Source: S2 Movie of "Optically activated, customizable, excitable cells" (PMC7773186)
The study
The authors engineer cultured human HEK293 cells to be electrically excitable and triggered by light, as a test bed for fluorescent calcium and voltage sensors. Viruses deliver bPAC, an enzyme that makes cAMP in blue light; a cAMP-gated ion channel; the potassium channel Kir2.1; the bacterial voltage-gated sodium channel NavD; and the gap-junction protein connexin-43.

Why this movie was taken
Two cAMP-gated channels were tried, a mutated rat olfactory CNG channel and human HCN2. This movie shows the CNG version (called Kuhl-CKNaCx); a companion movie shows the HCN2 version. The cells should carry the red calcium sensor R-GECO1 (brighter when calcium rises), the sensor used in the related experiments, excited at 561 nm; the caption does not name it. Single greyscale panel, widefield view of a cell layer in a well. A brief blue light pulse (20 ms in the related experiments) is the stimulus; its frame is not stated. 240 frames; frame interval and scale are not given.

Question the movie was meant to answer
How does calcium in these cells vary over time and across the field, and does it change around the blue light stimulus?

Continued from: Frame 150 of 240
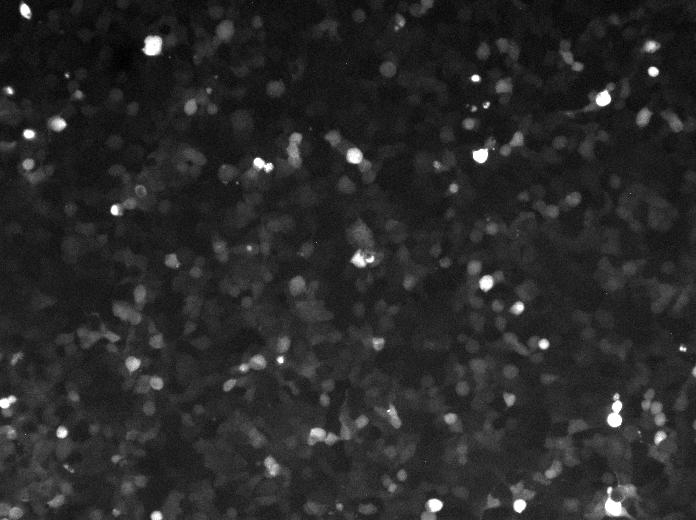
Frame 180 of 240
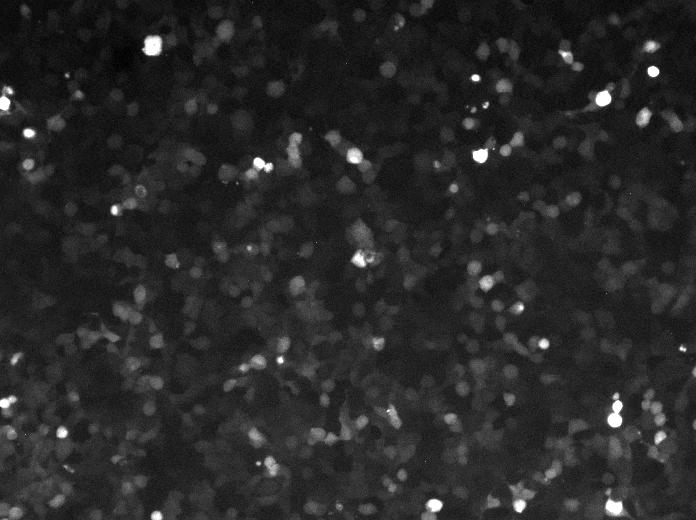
The lower-right patch fires two calcium pulses in succession from about the same place, the clearest sign yet of a repeating local source. The thin cells around the saturated edge cell, up at frame 150, give way by frame 153 to cells farther up and to one on the right, then by 155 to cells near the saturated stack, and the patch is near rest by 160. A stronger pulse starts in a thin process at frame 168. By 170 to 171 it fills the cells from the edge cell up to the stack, and by 171 to 173 it also reaches cells on either side; most have dimmed by 175, with a fainter return near the stack at 178. Some of the same cells fire both times, so recruits can respond again within about 20 frames, probably once stores and release channels recover. The edge cell's saturated area nearly doubles during the second pulse and shrinks back by 178, so it probably rises with the patch. Repeated ATP release or IP3 pulses from it would fit, though the thin process lights first.

Elsewhere, plateaus end separately: the upper-left corner cell by frame 160, the lower-left leader by about 170, a round cell right of centre by 180. A far-left edge cell jumps from background to saturation within two frames, by 176. No second shared response appears, and these pulses stay local.

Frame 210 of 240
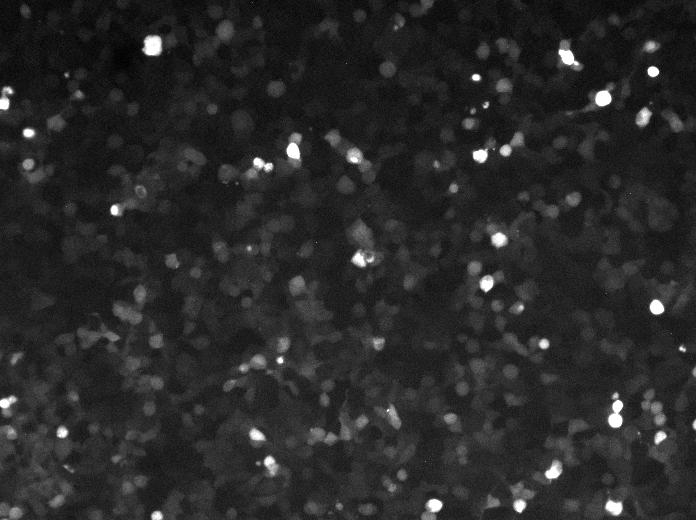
Local calcium spread keeps recurring from new single cells, and in most cases the followers clear well before the leader. A lower-left-centre cell is saturated by frame 183; a tapered cell joins at once and flat neighbours above and below by 184 to 186. They are near rest by 190, yet the leader holds past 205 and is falling by 210. At upper right, a compact cell is saturated by frame 184, its touching partner by 185, and then cells around it light in near-to-far order over 185 to 188, including one with a long process, before fading by 190; the leader stays saturated. At the right, a compact cell saturates by 194 with flat cells glowing beside it at 195 to 196, and these have cleared by 200. Right of centre, another lights with a dimmer neighbour at 205 and is alone by 210. A short IP3 or ATP pulse at the leader's onset, followed by its own sustained entry or release, would fit.

Plateau length varies widely: a round lower-centre cell is bright only around frame 200, whereas the upper-right leader is still saturated. The process-bearing upper-right cell dips slightly below saturation around frame 200 and regains it by about 203, so flux can strengthen again within a plateau. Scattered onsets still argue against another shared light response.

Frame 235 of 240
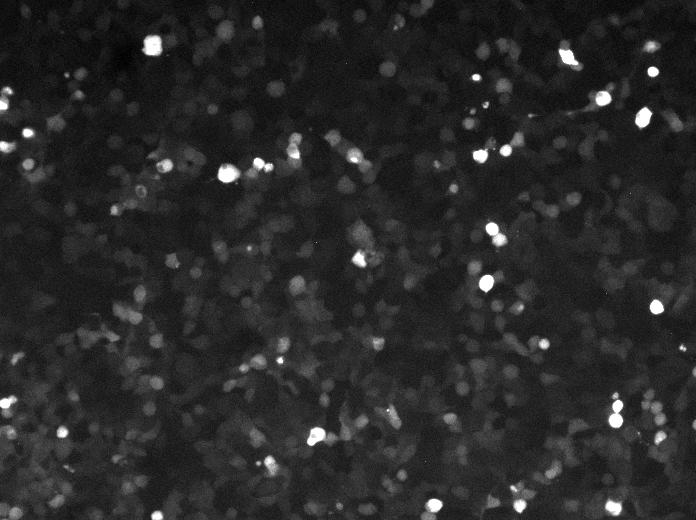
Calcium activity stays sparse and unsynchronised, with plateaus ending and starting cell by cell and no second layer-wide response. The lower-left-centre leader fades to its neighbours' level, and a cell near the centre and one at lower right lose saturation by about frame 218. New rises are scattered: a lower-centre cell starts by 231 and saturates by 235, when one at upper right also saturates.

Two touching pairs change in sequence. Right of centre, one cell dims by 218 and its neighbour is bright by 223. Left of centre, a small cell beside the bright pair is up from 218 to 227 and fading at 231, before the large round cell next to it jumps to saturation by 235. IP3 or current through connexin-43, or released ATP, could relay the rise, but the gaps also allow independent onsets.

In the upper left, a thin cell lights by 227 and fades while its compact neighbour keeps climbing. This weakens the rule that the long-plateau cell always leads: both may answer one signal and differ in clearance.

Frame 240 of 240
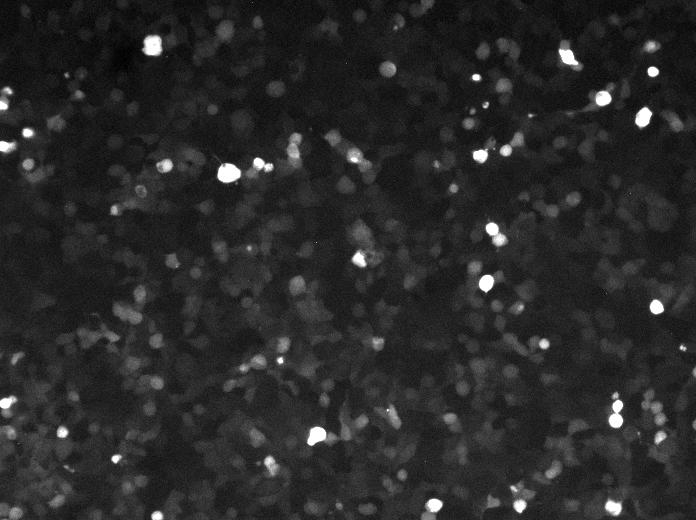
The layer ends the recording as it spent most of it, with calcium rising and clearing in single cells or small neighbourhoods. The large round cell left of centre fills to uniform saturation by about frame 238. Meanwhile a thin process beside it flashes at 236 to 237 and is nearly gone by 239, when a faint flat cell below also lights briefly. A short pulse of released ATP, or of IP3 through connexin-43, would fit, although the process could belong to the round cell itself.

A lower-left cell saturates by 240, while a round cell at upper centre brightens over the last two frames. The lower cell of a touching pair right of that large cell fades. These scattered changes suggest independent entry, release and pumping.

Across the movie, the rise that began right after the frame-61 flash remains the only layer-wide response; the flash at frame 121 drew none. The layer therefore responded to light once and then failed, though it kept making spontaneous local transients. Without a control lacking bPAC or CNG, their roles remain inferred.

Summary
These HEK293 cells were built so that blue light makes bPAC produce cAMP, cAMP opens the CNG channel, and the inward current drives NavD from a Kir2.1-held resting potential. Connexin-43 should link neighbours. The presumed R-GECO1 signal reports only the calcium outcome.

Until frame 60, most of the sheet stayed at low calcium, while scattered cells ran independent transients, often with long saturated plateaus. At frame 61 the whole field brightened for one frame, very probably the blue flash acting on R-GECO1, which blue light reversibly photoactivates in other work [PMC3586699]. From frames 62 to 63, dozens of separated cells began to rise. The response peaked at about frames 66 to 67 and was back near baseline by about frame 81. Each recruit rose and cleared on its own schedule, probably because expression and calcium handling differ between cells. The same one-frame lift returned at frame 121, with no layer-wide response.

From frame 77 onward, calcium repeatedly rose in small patches, often after one leading cell (frames 83 to 92, 118 to 128, 168 to 175, 184 to 190). These patches cleared locally, and no wave crossed the layer. Single-cell plateaus continued to frame 240.

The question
The movie largely answers the question. Calcium is mostly low across the field, with unsynchronised single-cell transients throughout and local group events from frame 77. It does change around the first stimulus: about half of the cells that could be followed rose within ten frames of the frame-61 flash. After frame 121 only about 7% did, outside one patch already under way, close to the 1 to 6% seen in unstimulated stretches. Onset times show no front across the field, though near neighbours are slightly more alike than chance. The flash times are read from the sensor's own brief reaction, and no control lacks bPAC or CNG, so the movie cannot prove that cAMP, CNG or NavD carried the rise. Saturation hides further rises in the brightest cells.

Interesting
First, the layer answers the first flash but not the second, and the companion HCN2 recording does the same at the same frames. A lasting refractory state, such as CNG desensitisation, depleted stores or faster cAMP breakdown, is a guess; because HCN2 cells fail too, a cause beyond CNG is likelier. Confidence in the failure is high. Varying the interval between flashes, with a cAMP sensor, would test it.

Second, followers often light in near-to-far order and clear before their leader (frames 77 to 92, 89 to 102, 118 to 150, 184 to 210). A short pulse of released ATP, or of IP3 through connexin-43, could explain this better than steady calcium leakage. I am fairly confident of the order, not of the messenger; an upper-left leader at frames 129 to 139 cleared with its followers. Apyrase or P2Y blockers, compared with gap-junction block or omission of connexin-43, would separate the two.

Third, the lower-right patch fires twice, near frames 150 and 170, and some of the same cells respond both times. This suggests a repeating source and cells that recover within about 20 frames, even though the layer did not answer light again after 60. Confidence is moderate, since saturation partly hides the likely source. Lower exposure and store depletion with thapsigargin would test it.

